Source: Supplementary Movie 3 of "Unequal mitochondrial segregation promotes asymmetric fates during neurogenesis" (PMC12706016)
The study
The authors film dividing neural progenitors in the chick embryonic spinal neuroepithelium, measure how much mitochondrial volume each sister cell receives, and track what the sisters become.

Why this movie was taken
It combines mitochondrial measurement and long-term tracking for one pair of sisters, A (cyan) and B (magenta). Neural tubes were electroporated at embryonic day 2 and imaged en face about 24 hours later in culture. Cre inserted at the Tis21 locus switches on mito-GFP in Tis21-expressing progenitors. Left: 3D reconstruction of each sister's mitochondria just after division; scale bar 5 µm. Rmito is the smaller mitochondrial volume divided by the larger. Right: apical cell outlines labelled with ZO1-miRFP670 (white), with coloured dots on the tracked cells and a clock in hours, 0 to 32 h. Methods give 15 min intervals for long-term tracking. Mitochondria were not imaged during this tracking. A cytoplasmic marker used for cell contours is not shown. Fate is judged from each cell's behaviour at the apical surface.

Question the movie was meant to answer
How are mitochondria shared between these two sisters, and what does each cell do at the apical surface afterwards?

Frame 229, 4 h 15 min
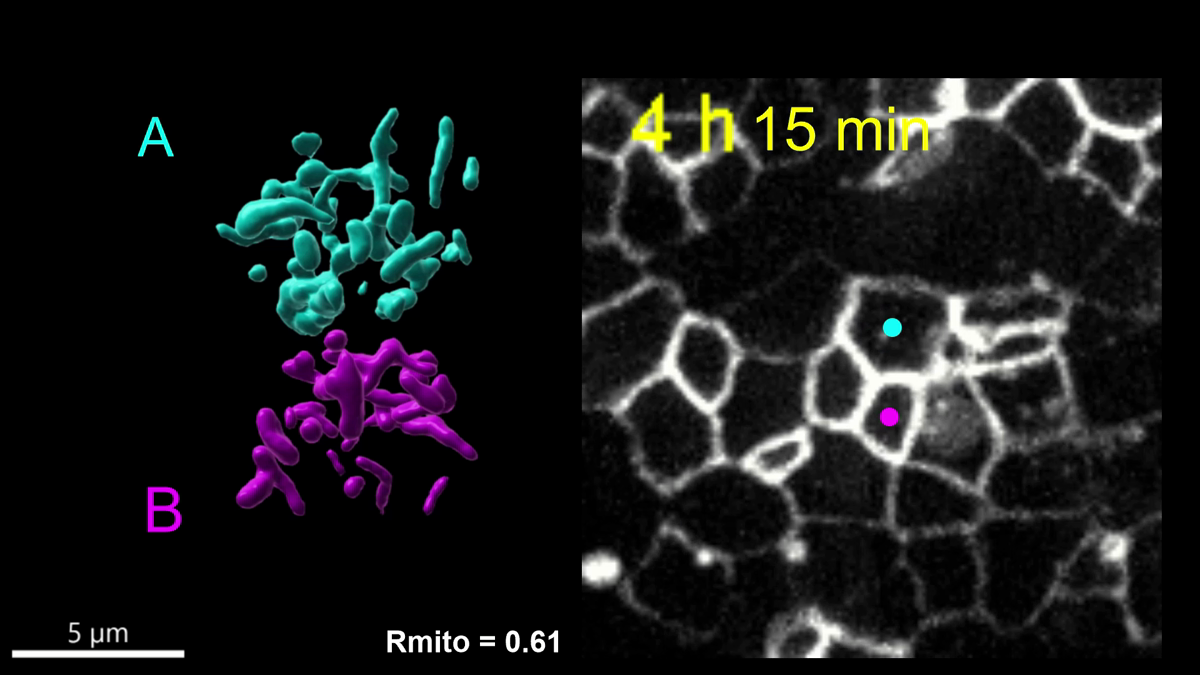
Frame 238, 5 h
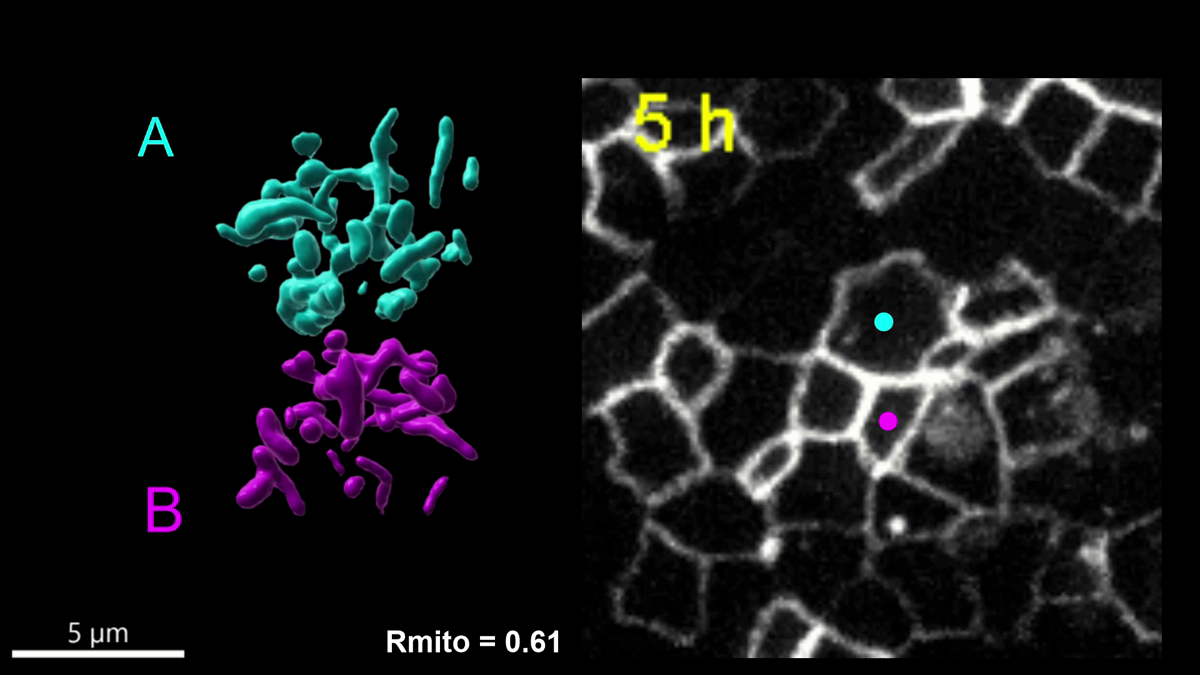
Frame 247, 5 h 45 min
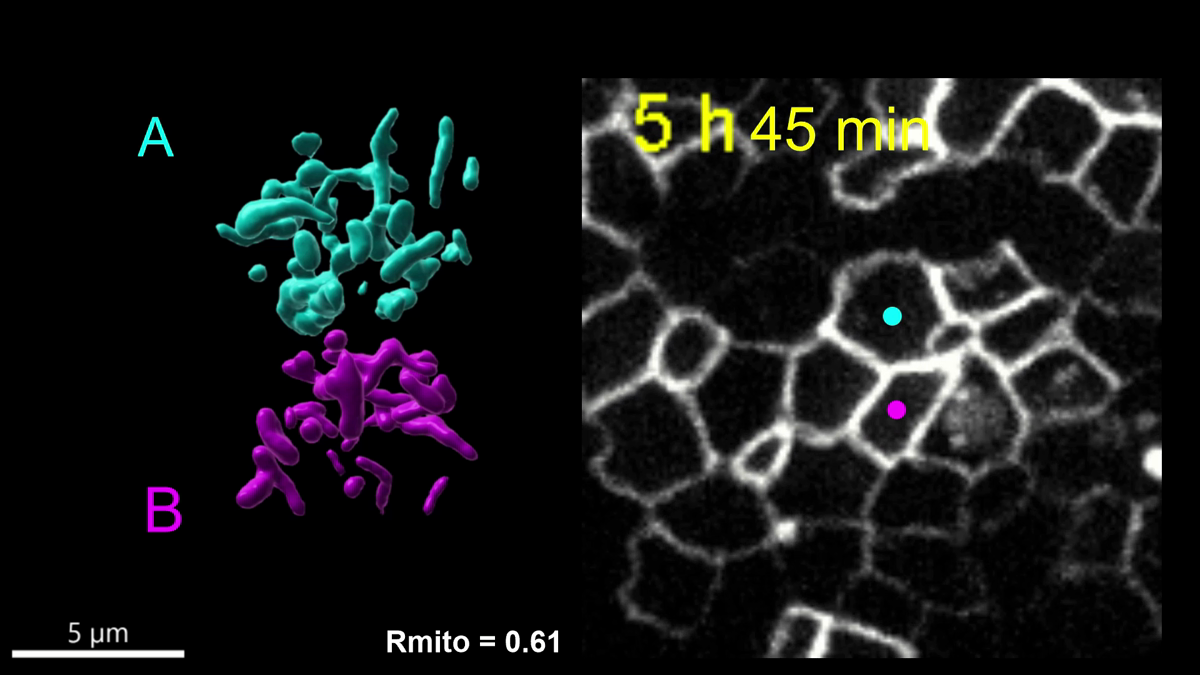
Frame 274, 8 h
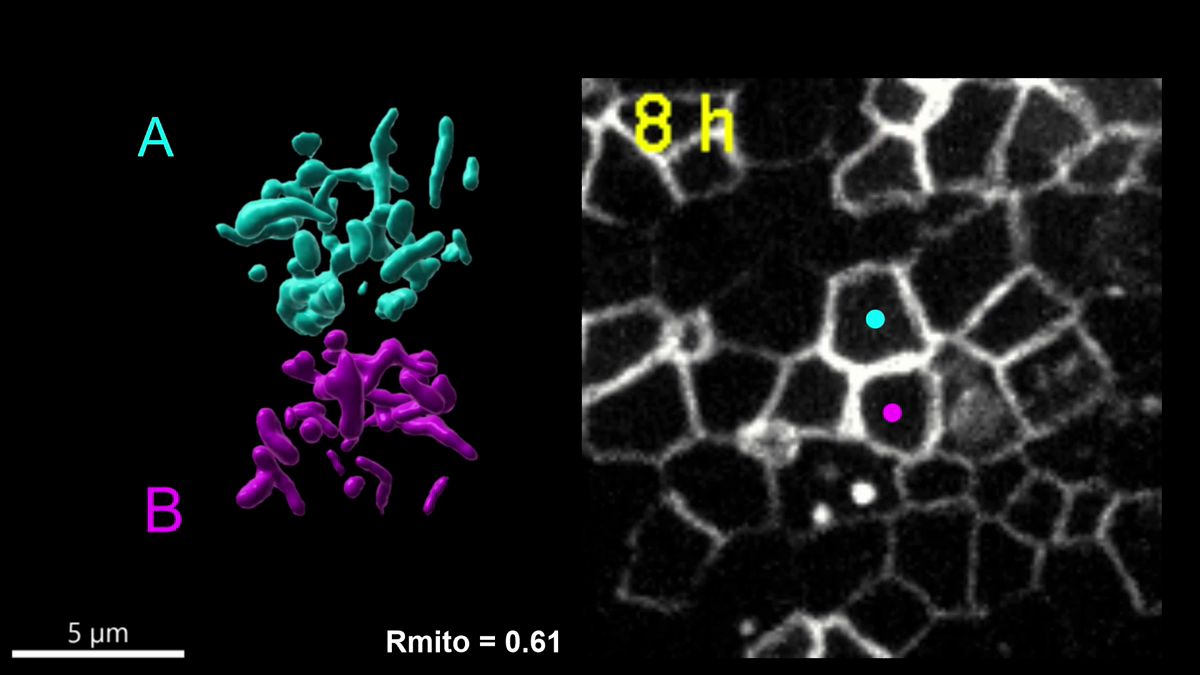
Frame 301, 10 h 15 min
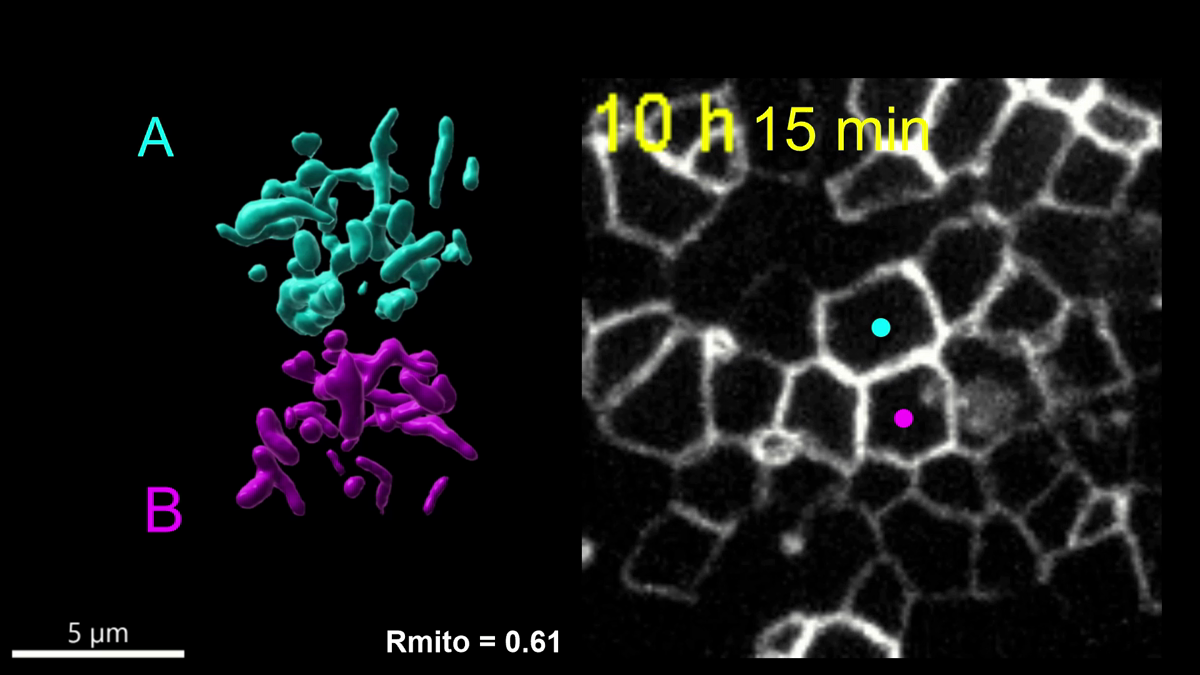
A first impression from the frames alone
Constricted apical ends can persist for hours, with very different dwell times, before the last contact is lost quickly. B's opening is closed or nearly so by about 20 h 15 min. Its ZO1-dense tip persists to 24 h 30 min, fragments at 24 h 45 min and is absent at 25 h. Other cells also pause. One ring forms by about 4 h 15 min and vanishes between 14 h 15 min and 15 h. Another small ring at the flanking cell's corner is visible from about 4-5 h, is a dense spot at 15 h, and is gone by 17 h 15 min. By contrast, the tiny cell beside the A-B contact goes from ring to shared vertex within a few hours. Separate constriction and adhesion-loss steps are known for chick neurons. The possible novelty is a variable waiting state followed by switch-like release, with the cue for release unknown. That these cells are all neurons is inference.

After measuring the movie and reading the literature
Departing cells leave tiny contacts for variable times
In films of chick embryonic spinal cord, six cells leaving the inner surface shrank their surface patch to a bright dot, which was seen solid for anything from about half an hour to about three hours, and perhaps longer, before it disappeared.

First, what could not be tested: no film here carries an adhesion, membrane or neuronal marker during tracking, and images are 15 min apart. Whether a ZO1 spot is an attached cell, and whether release is a switch, remains untested.

What is seen is narrower. Six exits were followed, five in this movie and one in the NN movie. All six end as a compact ZO1 spot. In three (B, R1 and NN sister A) the compact phase lasts at least 1.5 h; in two (R2, R3) about 1 h or less; in R4 the ring appears to re-open, giving no single value.

For B, the tracking dot hides the centre until 22 h 30, so closure by 20 h 15 is not readable from the movie. The tip is solid from 22 h 45 to 24 h 30 and gone at 25 h. Fig. 2d suggests closure by 20 h. NN sister A has the same problem: it is no larger than its dot from about 24 h 30 but seen uncovered only from 28 h to about 29 h 30, and its visible signal nearly vanishes at 25 h 30. 

The first reader merged two different waits. R2 stays small but open for about 11 h and closed for under an hour. Two further exits, R3 and R4, were missed.

Several measurements oppose a hold followed by a switch. B's bright pixels fall 639, 588, 508, 340, 48 in its last hour. R3 and R4 also dim before loss, and R1 declines slowly. R4 re-opens for about 2 h and R1 reads open once. On the other side, B, R1 and R4 each show a large fall in the last step. The NN spot drifts about 50 px relative to estimated tissue motion, so a shed remnant is not excluded. In the PP movie 0 of 2 tracked sisters form such a spot, and both divide.

The simplest account is ordinary delamination: constriction concentrates the label, and a small contact or remnant lasts a variable time. Noisy continuous constriction would look the same in six cells.

The paper shows the spots in Fig. 2d and Fig. S4c without measuring their duration in the passages read. Fig. S4's legend calls sister A delaminated at 28 h while its spot is visible; the movie's caption comes at 30 h 15. The nearest paper opened, on Mib1 in chick, already shows small, still-attached apical ends; constriction and release are separable with taxol. What remains is a few single-cell durations, useful as a caution when timing delamination from ZO1.

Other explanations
Exclusive causes:
1. A true closed, attached hold ended by a separate trigger: about 15%. For: B and possibly NN A stay compact for hours; final fall in one step in 3 of 6. Against: prior dimming, re-opening, no adhesion marker.
2. Dying or extruded cells behind most bystander exits: about 10%. For: R2 (and perhaps R3) ends near bright debris; the authors regard abrupt detachment as probable death. Against: these cells shrink over hours.
3. Focus, tilt or display scaling creating the dwell: about 10%. One frame (23 h 15) is clearly rescaled and 1 um z-steps limit small rings; R4 and R1 re-opening could be focus. Against: neighbours stay sharp while tips vanish at different times.
Separate question, can overlap with any of these: 
4. For part of its life the spot is a shed remnant and the cell has gone: about 25-30%. For: chick neurons shed an apical tip; the Fig. 2d and S4c schemes draw the cell detached at 24 h and 28 h while the spot is visible; the NN spot moved (-35,+84) px against an estimated tissue motion of (-26,+32) px, about 50 px of relative drift. Against: B's tip stays at the shared vertex; most free debris lasts one frame. This is not excluded and would shorten the true dwell.
5. The dot overlay hides the lumen of B and NN A. Real: it leaves only the firm minima above.

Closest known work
Nearest: PMC5945229 (opened by passages; chick, ZO1 reporter). Prospective neurons shrink their apical area before delamination, with lower N-cadherin in small areas and Tuj1+ cells still attached. Same: small, still-attached apical ends under the same label. Differs: fixed time points in the passages read. Left as new here: only single-cell durations of the compact phase in 6 exits, without proof of attachment.
PMC5653239 (opened by passages; chick): acto-myosin constriction, then centrosome movement and abscission; with taxol some cells constrict yet stay attached. Constriction and release are thus already separable; that is in Neurog2-driven slices.
PMC7892903 (review, opened by passages): AJ-ring constriction; timing of endfoot detachment matters for neuron output.
PMC10171865 (opened by passages; mouse primitive streak, ZO-1-GFP): pulsed ratchet constriction with stable periods, asynchronous between neighbours.
PMC7252506, PMC10482005, PMC7108746, opened by passages: cilium shedding, beta-catenin before detachment, stepwise delamination; less close.
Das and Storey 2014, PMC4066580: not available, so its timings are unchecked and could already cover this.

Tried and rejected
Lumen area by flood fill leaked through dim junctions and under the dot. A 0.55-of-maximum mask flickered between open and closed because rings are unevenly bright. Polar profiles recentred onto ring walls for large rings, so they were trusted only for compact spots and checked by eye in the montages. For B in the dotted frames the profile is an overlay artefact (centre near 0) and was discarded. An earlier reading of NN sister A as lumen-less from 24 h 15 was withdrawn because its dot hides the centre. The right panel's scale was not established, so no micrometre values are given. A suspected missing time point near 21 h was not real.

